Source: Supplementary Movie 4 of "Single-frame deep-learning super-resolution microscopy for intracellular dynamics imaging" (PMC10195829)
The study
The authors train neural networks to turn one blurred fluorescence image into a super-resolution image (SFSRM), and use this to film fast events inside living cells.

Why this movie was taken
It is the two-colour demonstration of cargo transport. Live Beas2B cells (human line) express mEmerald-ensconsin, which labels microtubules (MT, green), and were incubated for 30 min with EGF joined to Qdot655, marking vesicles carrying internalised EGF (magenta). No drug was used to still the microtubules. Images are network reconstructions of Zeiss Elyra 7 frames, not raw data. The movie is edited, with title cards and several parts. Part I is a whole-cell view, 60 × 50 µm, filmed at 20 Hz for 5000 time points. The methods give 25.6 × 25.6 µm fields at 100 Hz for the other recordings; playback speed is not stated. The closing panels show vesicles at intersections of 2, 3-5 and >5 MTs (scale bars 500 nm); white lines and arrows are drawn on.

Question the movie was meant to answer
How do vesicles move relative to microtubules and their intersections, and how do the microtubules themselves behave?

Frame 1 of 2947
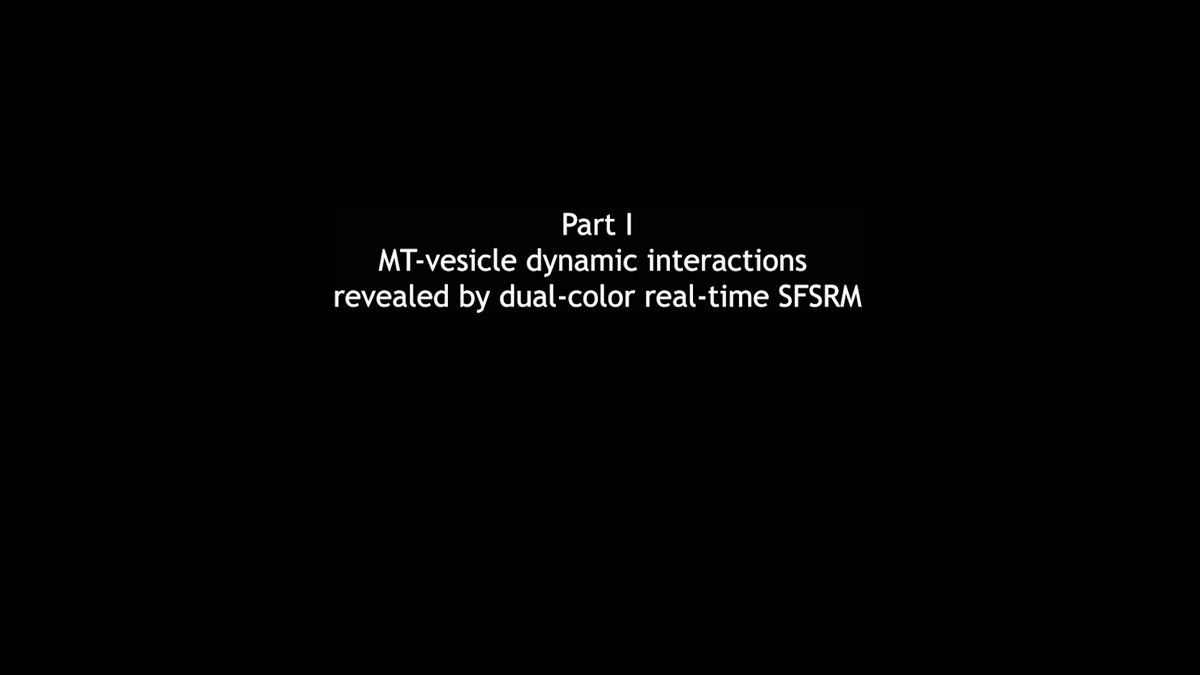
The system is the endosomal transport network of a living human bronchial epithelial cell. Microtubules, reported by the binding protein mEmerald-ensconsin (MAP7), are the tracks; the cargo is EGF coupled to Qdot655. EGF binds its receptor at the cell surface, and after 30 min of uptake most of it should lie in early to late endosomes, although some could still be at the membrane.

In other cells, dynein carries such endosomes toward microtubule minus ends, usually near the nucleus, while kinesins pull them outward, so a vesicle carrying both motor types can run, pause and reverse. Where microtubules cross, motors may engage a second track, so the cargo can pass, switch, stall or turn back. The filaments also grow, shrink, bend and slide, and without a stabilising drug these movements can carry or block cargo too. Ensconsin itself recruits kinesin-1, so its overexpression might bias transport. The experiment asks how crossings and moving tracks shape vesicle paths.

The cell's state cannot be read yet, because this frame is only the title card announcing microtubule-vesicle interactions. Vesicle distribution, network layout and motion must wait for the first cell images, which are network reconstructions, so very fine filament details deserve some caution.

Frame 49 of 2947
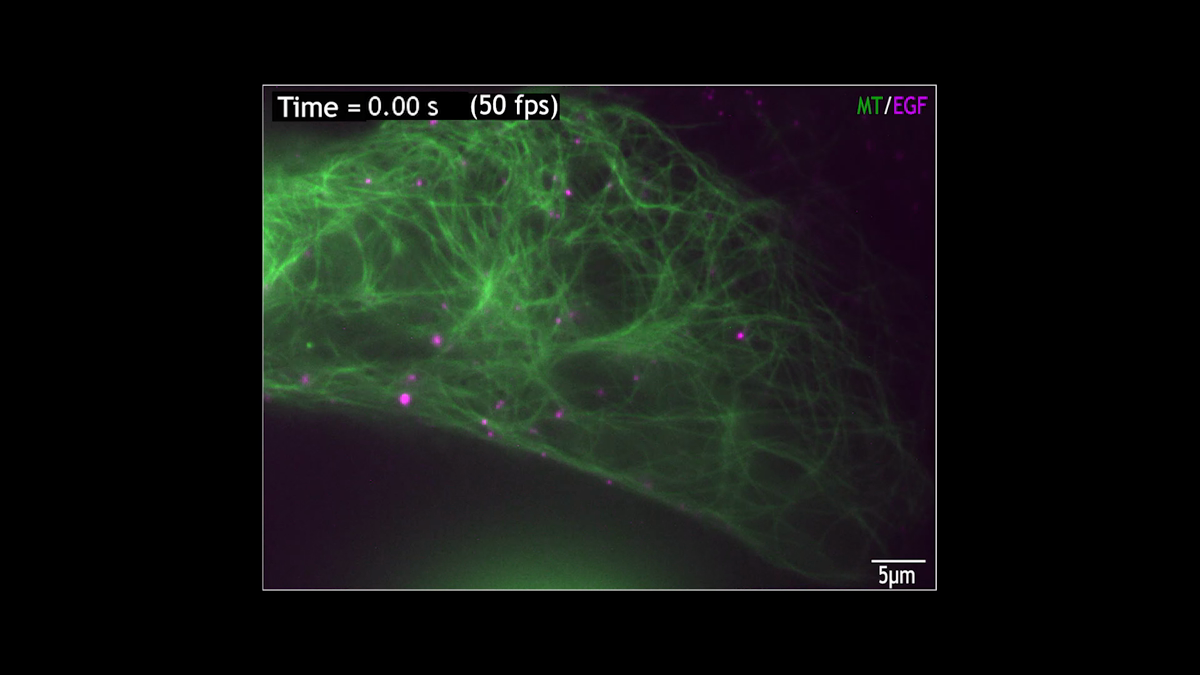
The cell has spread into a broad, thin sheet, and its microtubules form the track system that EGF cargo must navigate. The ensconsin-labelled array is densest in what is probably the thicker cell body, where filaments converge on a bright focus. From there it loosens into curved, crossing filaments toward the spread edge, while bundles run parallel to the straight cell margin. The focus could be the microtubule-organising centre, but bundling or overlap would look similar, so filament polarity is unknown.

After 30 min of uptake, the EGF is in a few dozen separate spots, not one perinuclear cluster, and several lie along the marginal bundles. The largest, brightest spots probably hold more Qdots, as fused or clustered endosomes would. Spots beyond the labelled edge may be in a poorly expressing neighbour or stuck to the glass.

The clock reads 0.00 s, so no transport can be judged yet. The filaments still look hazy, so this may be the blurred input, contrary to my expectation of a reconstruction.

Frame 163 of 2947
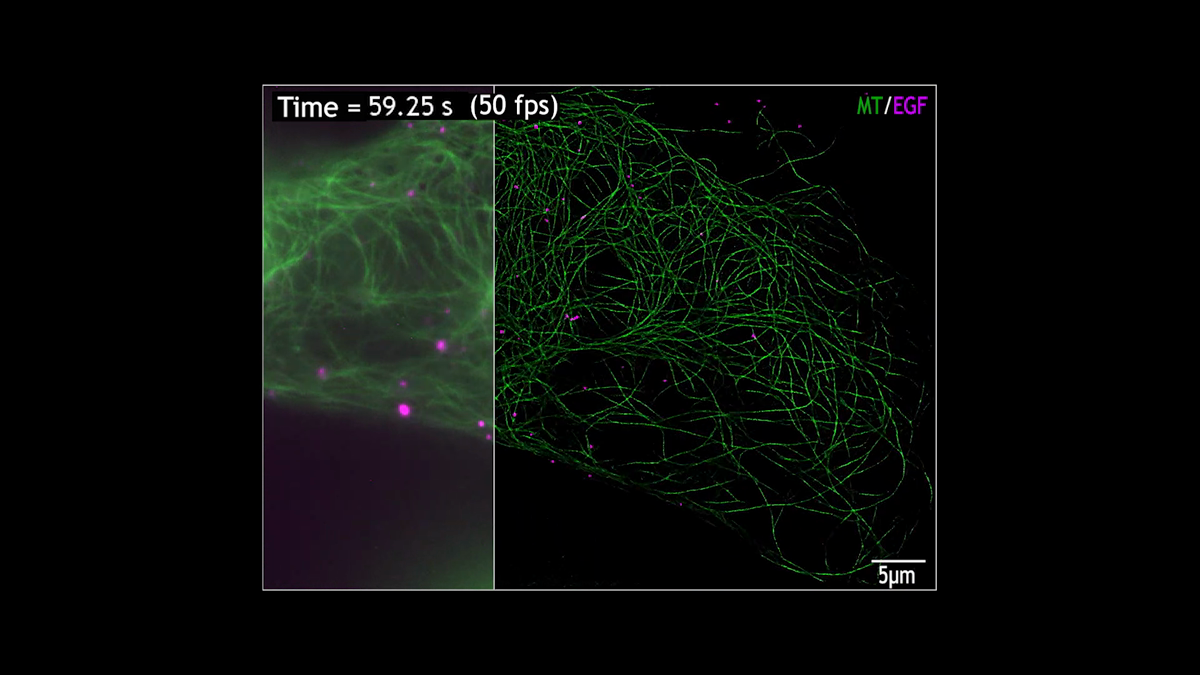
The EGF vesicles travel in bursts separated by pauses and reversals, as motor-driven endosomes often do. The largest cargo, on the marginal bundle, shuttles: it steps about 1 µm one way between 16 and 22 s, about 1 µm back between 43 and 48 s, and has reversed again by more than 1 µm at 59 s. Opposed motors would explain such switching. Another vesicle just inside the straight margin shifts about 2 µm in the first 8 s, stays nearly still for roughly 30 s, then moves again by 51 s. A motor team binding and losing its track, or a blocking crossing, could do this. Nearer the spread edge, two vesicles on the margin creep toward each other by about 1 and 2 µm in 59 s. Opposite directions argue against simple cell or stage drift. Most other vesicles barely move.

The earlier view was indeed blurred input. The reconstruction now separates its haze into many individual, curved and crossing microtubules, sparse in the dark pockets, so vesicles face frequent junctions. Weakly labelled filaments also lie near some spots beyond the apparent edge, making glass-stuck debris less certain there. The convergence focus is not yet resolved.

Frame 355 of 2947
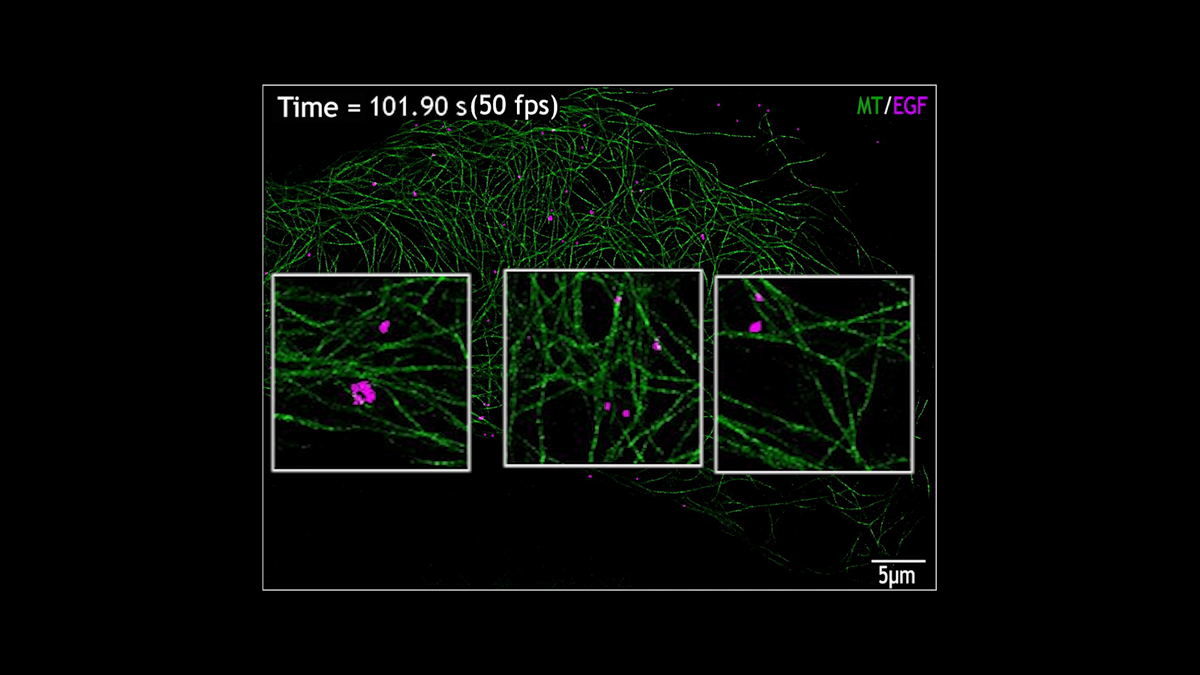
The EGF cargo keeps moving slowly and unevenly until 101.9 s, where the recording is frozen so that three regions can be enlarged. The largest vesicle creeps about 2 µm along the marginal bundle, away from the spread edge, most of it before 81 s and with a near-pause after that. A vesicle near the upper margin barely shifts, so this is not stage drift. Such slow net travel fits opposed motors, crowding or a moving bundle better than one uninterrupted motor run.

The enlarged regions do not continue into the filaments around them, and the large cargo in them lies about 1 µm from its place at 100 s, so they probably show another moment of the recording and cannot be read as the end of this movement. In them this cargo looks like a ring about 0.8 µm across, which could be a large endosome with EGF at its membrane or a cluster; the network may also have invented the hollow centre.

The regions range from dense crossings to sparse tracks. No clear radial aster appears in the now fully reconstructed array, so the earlier focus was more likely overlapping filaments. Filaments at the spread edge look patchier, through either remodelling or bleaching.

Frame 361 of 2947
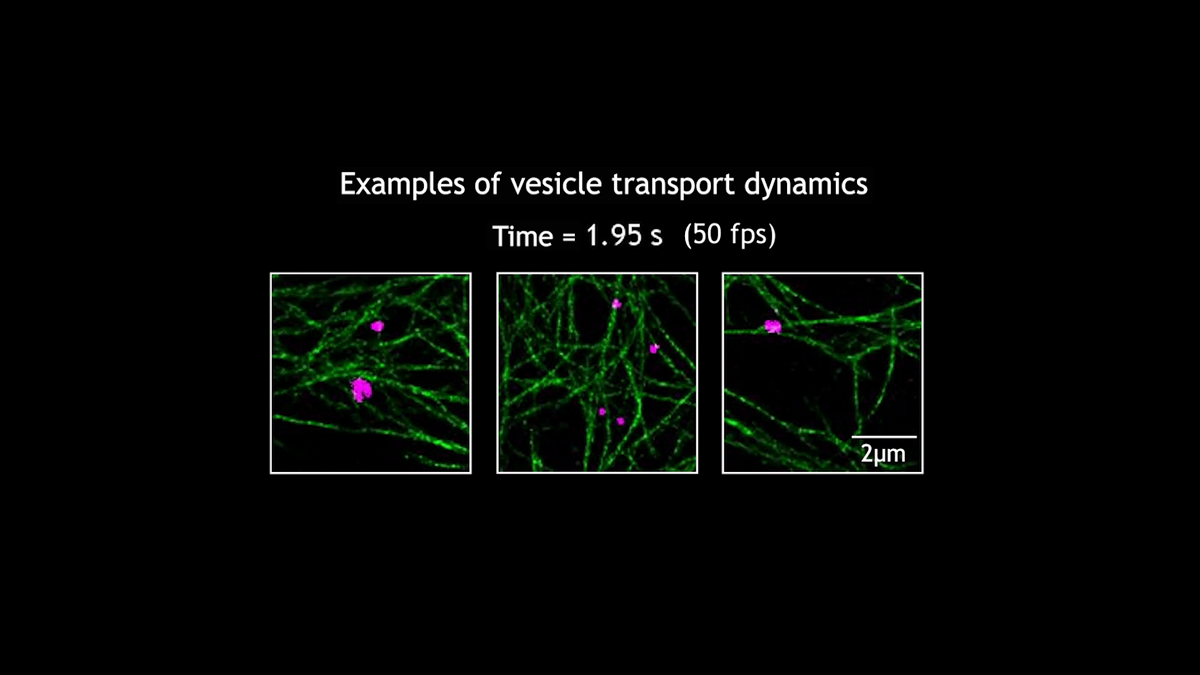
The three regions now set up a comparison between cargo held in a dense mesh, cargo on a bundle and cargo on sparse tracks. The clock has restarted at 1.95 s, and the filaments and cargo resemble the frozen enlargements closely, so those probably came from the first seconds of the same recording rather than from 101.9 s. In the mesh, all four EGF vesicles keep nearly the same places, and one still lies on the microtubule bordering an oval gap. Over about two seconds this only shows that they are not running; tethering, balanced motors or a brief pause would all fit.

On the sparse tracks, one vesicle about 0.5 µm wide sits where filaments converge, and the second spot seen above it is no longer separate. The two may have met, or one may have moved away; fusion is not shown. The filaments below also join at a different angle, so the tracks themselves probably shift.

The largest cargo stays on its bundle but now looks filled and about 0.65 µm across, so its outline changes within about two seconds. The ring should therefore not be taken as a fixed endosome shape; a tumbling vesicle cluster or a reconstruction error is more likely.

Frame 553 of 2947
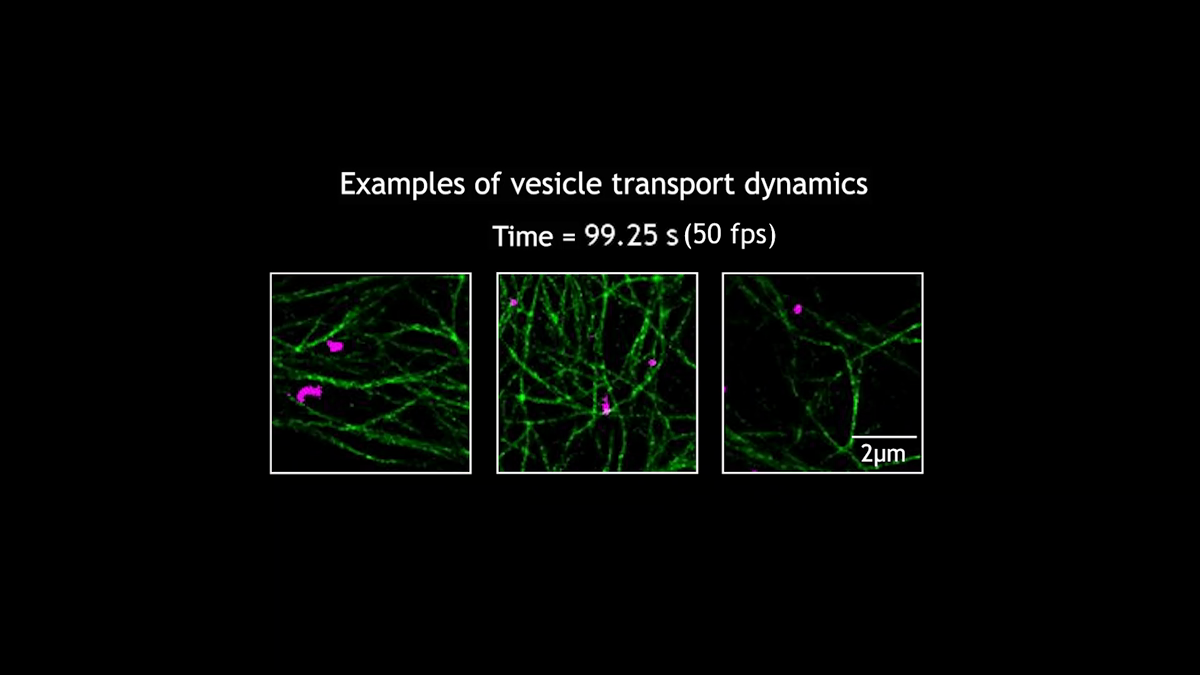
The EGF cargo behaves according to its local tracks, reversing where paths are open and lingering where filaments cross. The regions replay the whole-cell recording on its own clock, now sharply enough to follow single journeys. On sparse tracks, a vesicle leaves the upper junction within 7 s, hovers partway for about 35 s, and reaches a lower filament vertex by 48 s. From 66 s it runs back to the junction, about 4 µm in 8 s or 0.5 µm/s. Intermediate positions make one vesicle likely, so opposed motors or a track switch could explain this round trip.

The largest cargo reverses repeatedly: about 1 µm one way by 22 s, 1.3 µm back between 43 and 51 s, then about 1.9 µm the first way within 13 s before slowing. Its smaller neighbour mostly creeps one way, so shared drift cannot explain these reversals.

In the mesh, two vesicles near a crossing appear as one at 51 s but as two again at 69 s, which favours close contact over fusion.

The large cargo repeatedly appears as a ring or crescent, so a curved Qdot cluster or hollow endosome is plausible. Filaments rearrange, but the sparse ones that fade at 84 s and return may simply have left focus.

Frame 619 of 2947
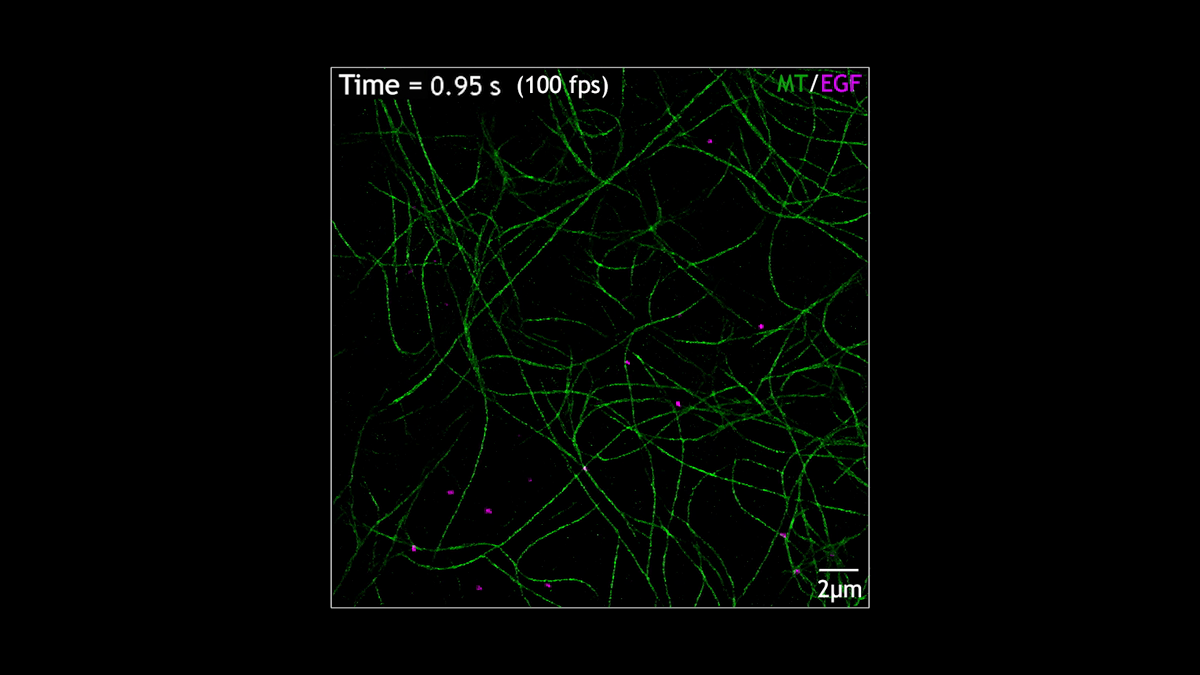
The question now moves from motor-driven runs to what EGF cargo does between them, in a different and sparser region announced as showing diffusive motion. A vesicle that loses its track should jitter with thermal and cytoplasmic agitation, while one held by motors or tethers should stay confined to its filament; filming at 100 Hz helps separate these.

Both situations appear possible here. One vesicle sits on a microtubule crossing and another on a filament near the lower bundle, whereas several lie in filament-free gaps, more than a micrometre from any visible track. Those could be detached endosomes, but unlabelled filaments, actin tethers or EGF still at the membrane would look the same. Most spots are only about 0.3 µm across, so they should diffuse more readily than the large cargo seen earlier.

Several microtubules bend into hooks or loops, probably from motor forces or growth against obstacles. At 0.95 s, a single view of this field cannot yet show any motion.

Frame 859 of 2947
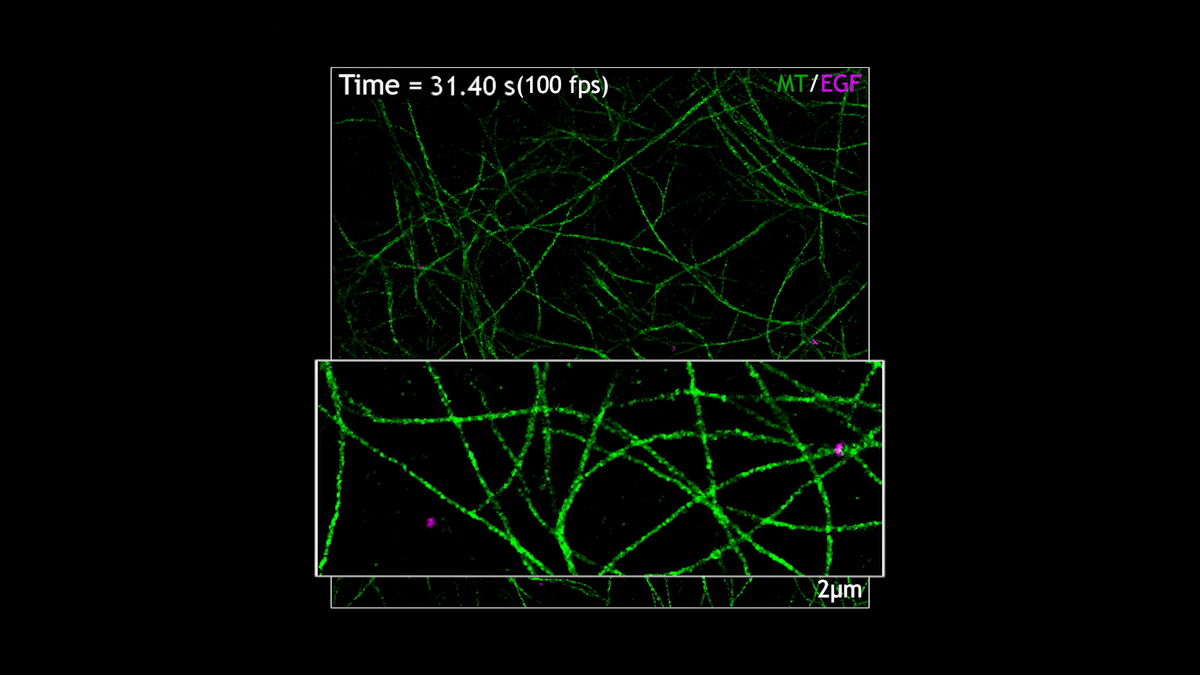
Most of the small EGF spots turn out to be held in place, whether on microtubules or in the gaps between them. The vesicle on the central crossing stays within about 0.2 µm from 0 to 31 s, and another keeps its place on the lower bundle. The filaments around them bend and shift, so tethering or balanced motors at those sites seems likelier than a generally frozen cytoplasm.

In the lower filament-free gap, spots vanish and reappear, but at least five of them return to the same sites within about 0.1-0.2 µm throughout the 30 s. Qdots blinking on vesicles that are tethered, docked or still at the membrane would do this; free diffusion would not bring them back. Real travel does occur beside them: from about 23 to 31 s one vesicle moves some 1.8 µm out of the crossing filaments toward the gap.

The microtubules themselves rearrange widely within 30 s: the loop near the upper margin is gone, while the long diagonal bundle persists. Recording is frozen at 31.4 s to enlarge one vesicle beside the nearest visible filament and another among converging filaments. As before, the enlarged region does not continue into its surroundings, so it probably shows another moment.

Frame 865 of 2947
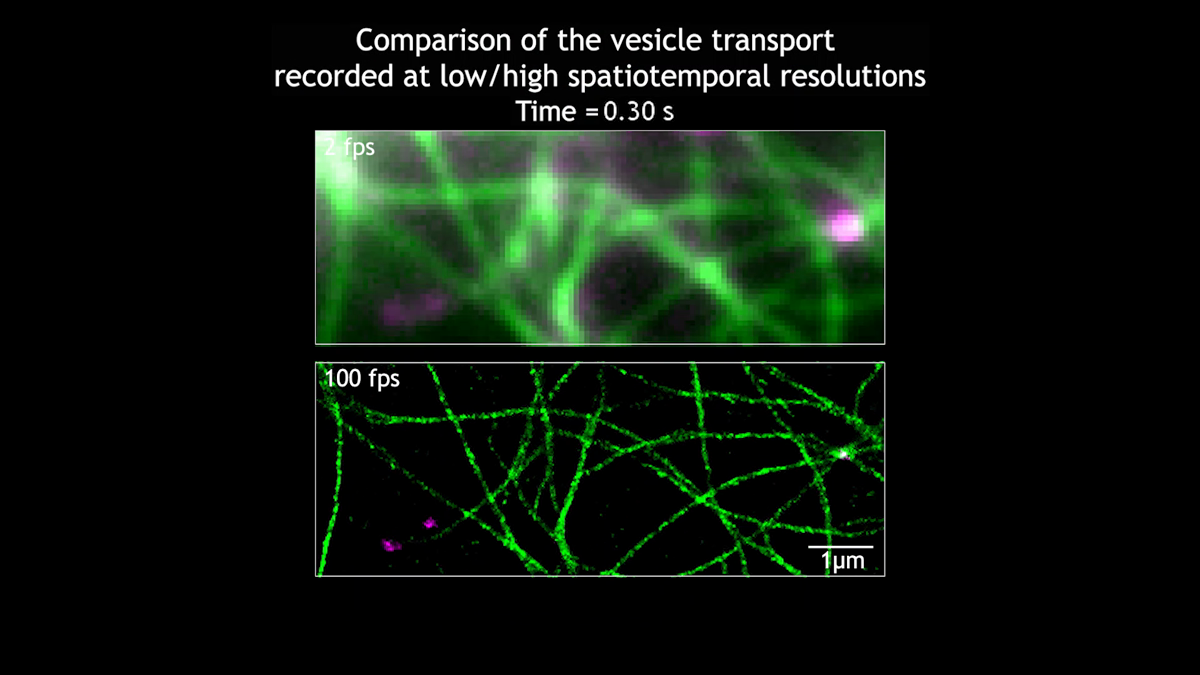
EGF vesicles in the gap beside the microtubules may be less detached than they seemed, because a faint filament now appears to curve off the nearby diagonal microtubule toward them. If real, it could be a dim or out-of-focus track within reach of their motors, although the network could also have traced noise. The new scale bar puts the first vesicle roughly 0.4 µm from the diagonal. A second spot now lies about 0.7 µm from it. The clock has restarted at 0.30 s, and the filaments and cargo match the enlarged region just shown, so that region came from the start of the recording; a spot appearing within a fraction of a second is more likely blinking than arrival.

The cargo among the converging filaments overlaps a microtubule, as an attached endosome would. It is much brighter than the gap spots in the blurred view, probably because it carries more Qdots or lies in better focus.

That view smears the gap pair into one patch and merges several crossings, hiding which track a vesicle could use. Motion cannot be judged yet.

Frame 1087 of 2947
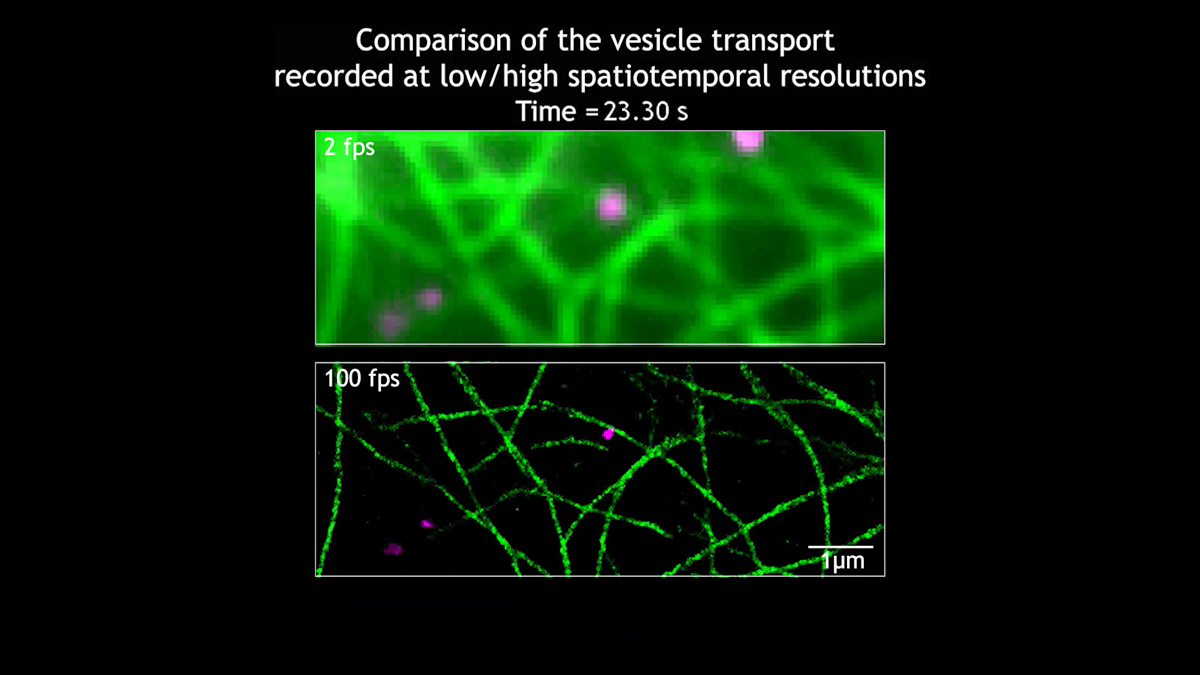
The bright EGF cargo behaves like an endosome pulled by motors, moving slowly at first and then running across the array in one overall direction. If it is one vesicle throughout, it leaves the converging filaments, nets about 1.5 µm in the first 15 s, then covers 2.5 µm in the next 8 s, or about 0.3 µm/s. At 19.6 s it sits on a crossing, and by 23.3 s it has passed it and lies beside a curved filament; a track switch or filament sliding could explain this. Several spots share its region at 8.2 s, so identity is less sure there.

The gap pair stays within about 0.1 µm of its two sites while its spots vanish and return, which again favours tethering with blinking or focus loss. The faint filament beside them recurs, making a real track likelier.

Central microtubules bend and shift while the far vertical one holds, which rules out simple drift.

